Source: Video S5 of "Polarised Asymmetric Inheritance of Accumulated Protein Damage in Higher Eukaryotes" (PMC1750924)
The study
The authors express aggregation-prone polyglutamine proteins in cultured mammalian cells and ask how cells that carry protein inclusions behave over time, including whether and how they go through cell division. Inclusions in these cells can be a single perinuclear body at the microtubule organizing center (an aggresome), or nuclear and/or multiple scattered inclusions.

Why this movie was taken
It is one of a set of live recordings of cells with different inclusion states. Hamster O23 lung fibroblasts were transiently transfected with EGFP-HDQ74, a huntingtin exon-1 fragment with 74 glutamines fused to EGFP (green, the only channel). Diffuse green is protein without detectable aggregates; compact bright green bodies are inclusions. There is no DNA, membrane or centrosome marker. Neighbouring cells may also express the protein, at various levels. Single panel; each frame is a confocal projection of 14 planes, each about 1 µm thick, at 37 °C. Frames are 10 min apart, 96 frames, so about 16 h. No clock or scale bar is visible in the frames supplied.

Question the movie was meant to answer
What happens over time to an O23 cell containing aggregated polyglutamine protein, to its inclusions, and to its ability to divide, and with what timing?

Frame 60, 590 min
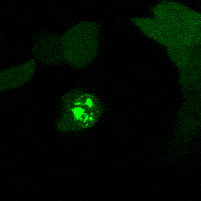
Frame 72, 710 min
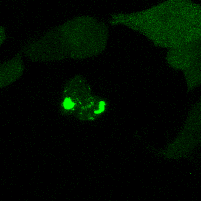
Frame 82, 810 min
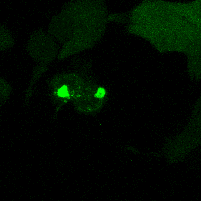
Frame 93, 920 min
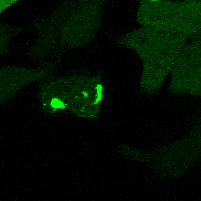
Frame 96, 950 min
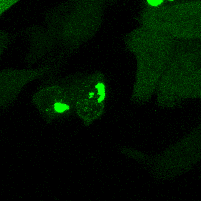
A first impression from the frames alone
Fast rounding and constriction followed by more than five hours without separation. Seen: after about two hours of compaction the cell becomes nearly spherical at 600-610 min and two-lobed by 630 min, similar to the 30-40 min rounding-to-cleavage of neighbours without visible inclusions. It then stays joined and re-spreads with a deep notch by 950 min. Inference: a mitotic attempt may begin with near-normal timing and fail at furrow completion or abscission, giving a binucleate or polyploid cell. Interphase contraction remains possible, and one cell cannot show that inclusions are the cause.

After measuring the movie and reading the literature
Fast pinching, then hours without clear separation
In the one filmed cell full of polyglutamine clumps, hours of shrinking were followed by rounding and pinching into two lobes within about 30-40 minutes, and the lobes then stayed in contact for at least five hours; without DNA or membrane labels it is unknown whether they became two cells.

What cannot be decided comes first. The movie has one cytoplasmic channel, so chromosome condensation, nuclear number, membrane closure and exchange between lobes are untestable, and the multi-inclusion condition rests on one cell and one event.

Cells with one aggresome divide normally in this study, whereas cells with many inclusions are said to take about nine hours. Video S5 is the only recording shown for that second claim.

The first reader's observation holds. The fibroblast retracts from about 260 min and is compact by 470 min. Until 570 min its secondary inclusions form a ring beside the main body, as expected if they are still confined in a nucleus (confinement is inferred). At 590-610 min the ring breaks up and the cell becomes nearly spherical, though it was almost as round at 490 min (circularity 0.88 against 0.91). At 620-640 min inclusions move to opposite sides and at 630 min an equal furrow appears. Rounding to furrow therefore takes 30-40 min. It takes 10-30 min in 3 of 3 comparison movies and 20-40 min in 2 of 3 neighbours; the third neighbour was compact for about 70 min first. I take the event as mitosis, about 80% likely.

The lobes remain in contact to the last frame. The narrowest chord is 20-31 pixels; it widens between 820 and 920 min, then narrows as the notch deepens. In S2 and S6 the neck was thread-like within a few frames.

Failed cytokinesis does not follow, because touching daughters look the same in projection. Arcs between lobes, unmixed inclusions and a late 8-31% brightness difference weakly favour two compartments. Near-equal brightness earlier, the temporary widening and puncta across the neck weakly favour a connection. An attempt to detect two nuclei failed. Against an inclusion effect, 1 of 3 inclusion-free neighbours cleaved at 340 min and then looked like one mass from 530 to at least 720 min. I give adherent or slowly parting daughters 55% and failed cytokinesis 35%.

The paper reports the delay but scores it as mitosis from 350' to completed cytokinesis at 900'. Its panels run about 50 min behind the movie, so these are about 400 and 950 min. At 400 min the cell is still tailed; 950 min is the last frame, with lobes touching. For this cell the 550 min may combine about three hours of contraction, half an hour of rounding and furrowing, and five hours of contact. A very long prophase remains possible.

The nearest paper I opened is the source itself; only this division of time is new (searches). It qualifies one published duration and establishes no cause.

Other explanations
(1) The authors' reading, one mitosis from 350' to 900': at their 350' panel (movie about 400 min) the cell is tailed, circularity about 0.6-0.7, and secondary inclusions are clustered, in a ring to 570 min. A very long prophase or prometaphase, with inclusions holding a ring without an envelope, cannot be excluded. About 15%; untestable here without DNA. 
(2) Cytokinesis failure or regression: about 35%. For: broad neck, temporary widening at 820-920 min. Against: no return to a convex outline. Seen outline only; nuclear number untested. 
(3) Interphase contraction or blebbing, no mitosis: about 12%. For: already compact and round (0.87-0.88) by 490 min. Against: equal furrow, inclusions moving apart, both halves re-spread. 
(4) Dying cell: about 5%. Against: it re-spreads. 
(5) Two separate daughters overlapping in projection: contained in the leading reading; 1 of 3 inclusion-free neighbours shows similarly long contact. 
(2) and (5) are outcomes of a mitosis, so these figures are not exclusive of the 80% for mitosis.

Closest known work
Nearest, opened: PMC1750924, the source. Same cell, same late outcome, severe delay of cytokinesis, and unspecified failures. Left as new: only the division of that time in this one cell into contraction, fast rounding and furrow, and long contact. 
Opened: PMC1750936, editorial synopsis; says severely damaged cells could not progress through mitosis; no timing. 
Search abstracts only, not opened: PMC4891019 (asbestos fibres, abscission failure and cytokinesis regression, proven there and not here); PMC3861614 (phosphorylation-defective vimentin, cytokinetic failure and binucleation, no polyglutamine); PMC4443816 (cytokinesis failure in trisomic cells). 
Seven searches found no paper that divides mitotic timing in polyglutamine multi-inclusion cells this way; the search covers titles and abstracts of open papers only.

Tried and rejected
Automatic search for dark nuclear discs after 870 min: positions jump and hits appear beside inclusions and between lobes, so it gives no evidence for two nuclei; it also found none before division, so it failed its own positive control. Discs seen by eye in averaged frames are only suggestive. Width on the inclusion-to-inclusion axis did not follow the furrow; replaced by shortest chord, which itself sometimes cuts off a corner. Pattern correlation as a clock for nuclear envelope breakdown failed: several comparable dips, and one registration reached its rotation limit. Neck values for the right-hand neighbour after 390 min and for S2 after separation are unreliable. Correction to the first version: the late brightness difference between lobes is 8-31%, not 7-23%, and seven searches were made, not six.

